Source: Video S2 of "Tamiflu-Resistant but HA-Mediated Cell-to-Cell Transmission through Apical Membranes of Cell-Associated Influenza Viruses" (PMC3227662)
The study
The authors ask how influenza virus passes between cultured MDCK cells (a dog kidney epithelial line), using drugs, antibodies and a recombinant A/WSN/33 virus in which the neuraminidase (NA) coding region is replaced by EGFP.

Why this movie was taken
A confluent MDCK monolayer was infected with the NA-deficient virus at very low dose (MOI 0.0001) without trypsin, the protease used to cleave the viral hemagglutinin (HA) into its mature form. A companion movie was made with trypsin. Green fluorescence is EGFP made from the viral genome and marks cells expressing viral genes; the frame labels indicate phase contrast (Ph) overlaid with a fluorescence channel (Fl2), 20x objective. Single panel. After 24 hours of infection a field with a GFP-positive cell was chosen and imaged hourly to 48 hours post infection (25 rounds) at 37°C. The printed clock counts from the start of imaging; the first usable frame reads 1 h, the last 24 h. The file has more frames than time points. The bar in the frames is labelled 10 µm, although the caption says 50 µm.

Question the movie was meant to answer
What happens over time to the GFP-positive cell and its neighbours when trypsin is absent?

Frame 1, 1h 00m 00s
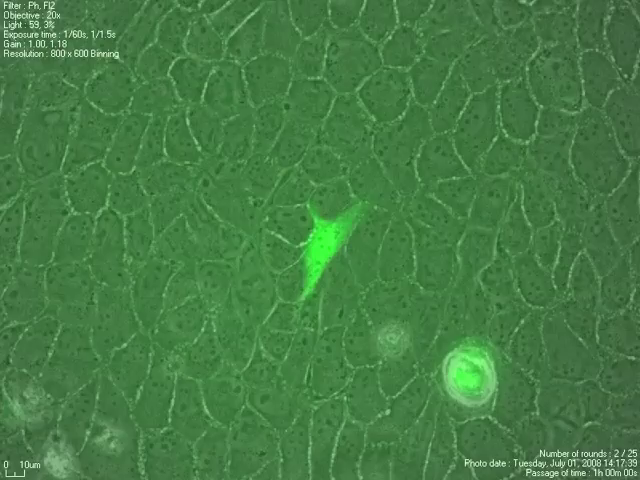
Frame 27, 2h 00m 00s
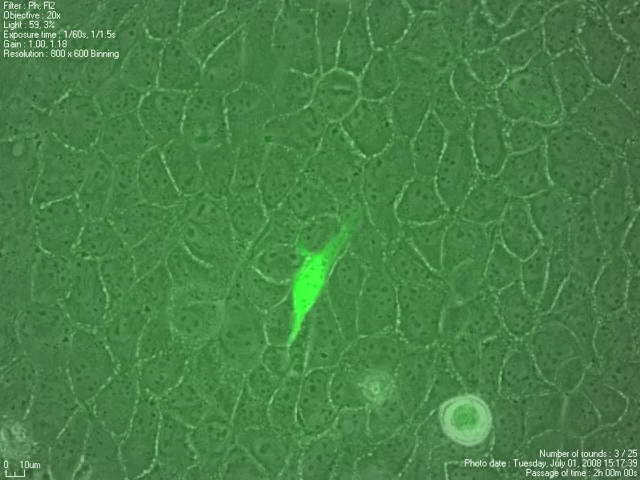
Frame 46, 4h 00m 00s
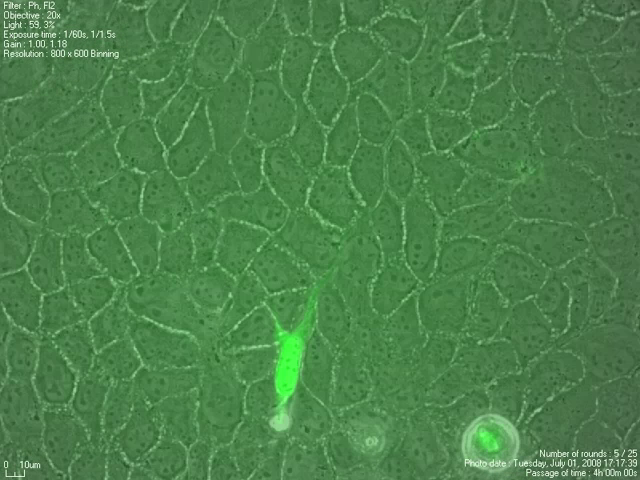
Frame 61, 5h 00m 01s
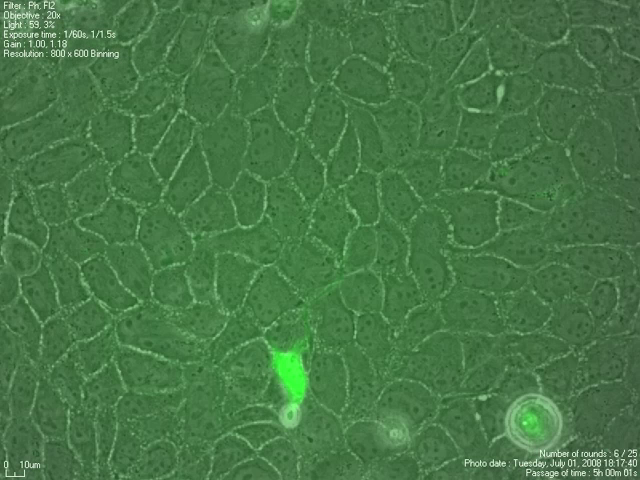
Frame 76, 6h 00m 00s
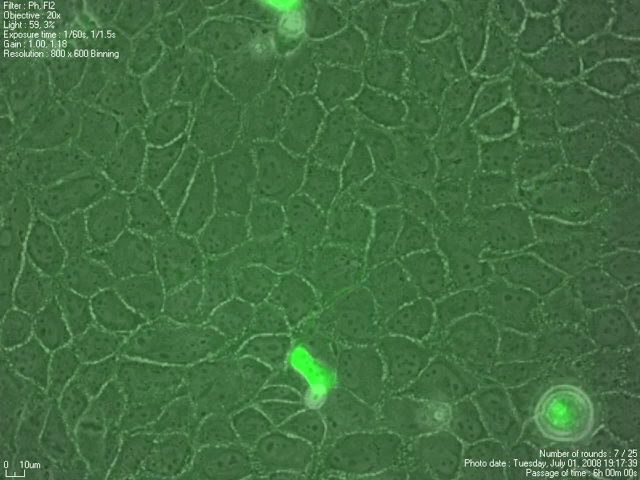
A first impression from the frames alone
Several infected cells share one field despite an MOI of 0.0001. Seen: two bright EGFP-positive cells at 1 h, a third carried in by the sheet at 6 h, plus weaker EGFP-positive material. Background: MOI 0.0001, so about one infected cell per ten thousand is expected. The field was chosen for one positive cell, but two more among what looks like a few hundred cells is far more than independent infection predicts. Inference: (a) virions without NA may clump through sialic acid, so one clump infects nearby cells; (b) an infected cell may have divided before arrest; (c) a short round of local spread may have happened before imaging; (d) the titre may undercount particles able to express EGFP. Option (c) would qualify the no-spread conclusion, because the first 24 h were not filmed.

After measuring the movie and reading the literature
Three infected cells in a supposedly one-cell field
A control movie described as following one virus-infected cell in fact contains three separate ones, several cell widths apart; their origin was not filmed, and the most likely reason is that more cells were infected at the start than the stated dose implies.

The origin of these cells cannot be tested from the files: that needs whole-well maps or filming from the time of infection. What can be tested is whether they are there. They are.

This is the no-trypsin control of a study of how influenza virus passes between neighbouring cells. Its caption describes one infected cell; the pixels show three, in one field of one movie. Two are present at 1 h, one embedded and one rounded, and the third is carried in already bright at 6 h. They persist through independent hourly exposures. Two dim objects remain unidentified.

The first reader's arithmetic holds for the stated dose. With about 150-220 cells per field and drift bringing in up to a second field, an MOI of 0.0001 predicts 0.015-0.044 extra cells, and two extra less than once in a thousand fields.

Spacing is the best clue. By the burned-in bar, the embedded cell lies 106-142 µm from the rounded cell and about 175 µm from the upper one, some 4-9 cell widths. In the one trypsin movie, spread is a contiguous patch. Without trypsin neither trackable cell recruits bright neighbours in view: the bright areas go from 1670 to 716 px and 1101 to 1007 px, while the same measurement in the trypsin movie rises from 1414 to about 30,000 px. The embedded cell is near the frame edge at 14-18 h, so its surroundings are partly unseen then.

Similar brightness does not help: recruits in the trypsin movie reach full brightness within about four hours, so earlier spread would look the same.

The paper's pictures suggest that more than one founder per field is not rare. Figure 4A without trypsin shows two positives about 430 µm apart, and 3 of 11 NA-deficient panels have a second focus. Eight of 11 do not, and all were selected. Titre was counted as infected foci, and influenza titres are known to miss semi-infectious particles.

I favour separate founders at a higher effective dose in a hand-picked field (about 50%). Clumped inoculum (20%) and transmission before filming (15%) remain open. Against my reading, even ten times the dose leaves this field at 1-7%.

Seen: three cells, their spacing, no bright recruitment. Inferred: their origin. Two of three cells are still bright at 24 h although the text says the signal disappeared. The no-spread conclusion stands for the filmed field and period.

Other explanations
(a) Clumped inoculum hitting nearby cells, about 20%. For: virus without NA aggregates (source introduction); close pairs of NP-positive nuclei at 8 hpi in Fig S1. Against: stock was released with bacterial NA; a clump should hit one or touching cells unless it broke up.
(b) Division of an infected cell, about 5%. For: a mitotic-looking cell in the sheet; sheet shear. Against: 4-9 cell widths apart, two divisions needed.
(c) Spread before 24 h, about 15%. For: not filmed; in Video S1 a recruit region went from 43 to 130 levels in about 3 h and 169 in 4 h, so equal brightness does not argue against earlier spread, and I withdraw that argument; unexplained dim patch by the upper cell. Against: no trypsin; no bright recruitment in view around 2 of 2 trackable cells; spacing.
(d) The rounded cell was shed elsewhere and resettled, about 10%. For: raised, halo. Against: it follows nearby sheet (-6,+48 against -13,+45 px in the first hour; many later matches below 0.35); does not explain the upper cell.
Artefact: excluded by persistence over independent hourly exposures.

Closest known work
Nearest: PMC3227662 (source, opened), Fig 4A: same virus, dose and no trypsin, with two separated positives. Left as new: only that the movie captioned as one cell holds three, and the mismatch with nominal dose.
PMC4595279 (passages opened): 90-99% of particles do not start productive infection alone, so infectious titres undercount entering particles; other strain, NA present, no spatial map.
PMC10294670 (passages opened): low NA activity raises local virion shedding; mentions aggregation; no excess founders without trypsin in the passages read.
Abstract only: PMC5216422 (nanotube spread), PMC10395763 (semi-infectious particle model), PMC13441297 (MOI errors for cytomegalovirus).

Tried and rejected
Third cell lighting up in view: rejected, it drifts in bright. Similar brightness as evidence against spread: withdrawn, recruits in Video S1 reach full brightness in 3-4 h. First optical-flow search was too noisy. The low-threshold spot search gives many false membrane spots in Video S1, so single dim hits are not counted. Ring test for recruits found no bright recruits; its ring is partly outside the field for the embedded cell at 14-18 h, so that gap is untested. Nuclei in Fig S1 could not be segmented (files not available to scripts).

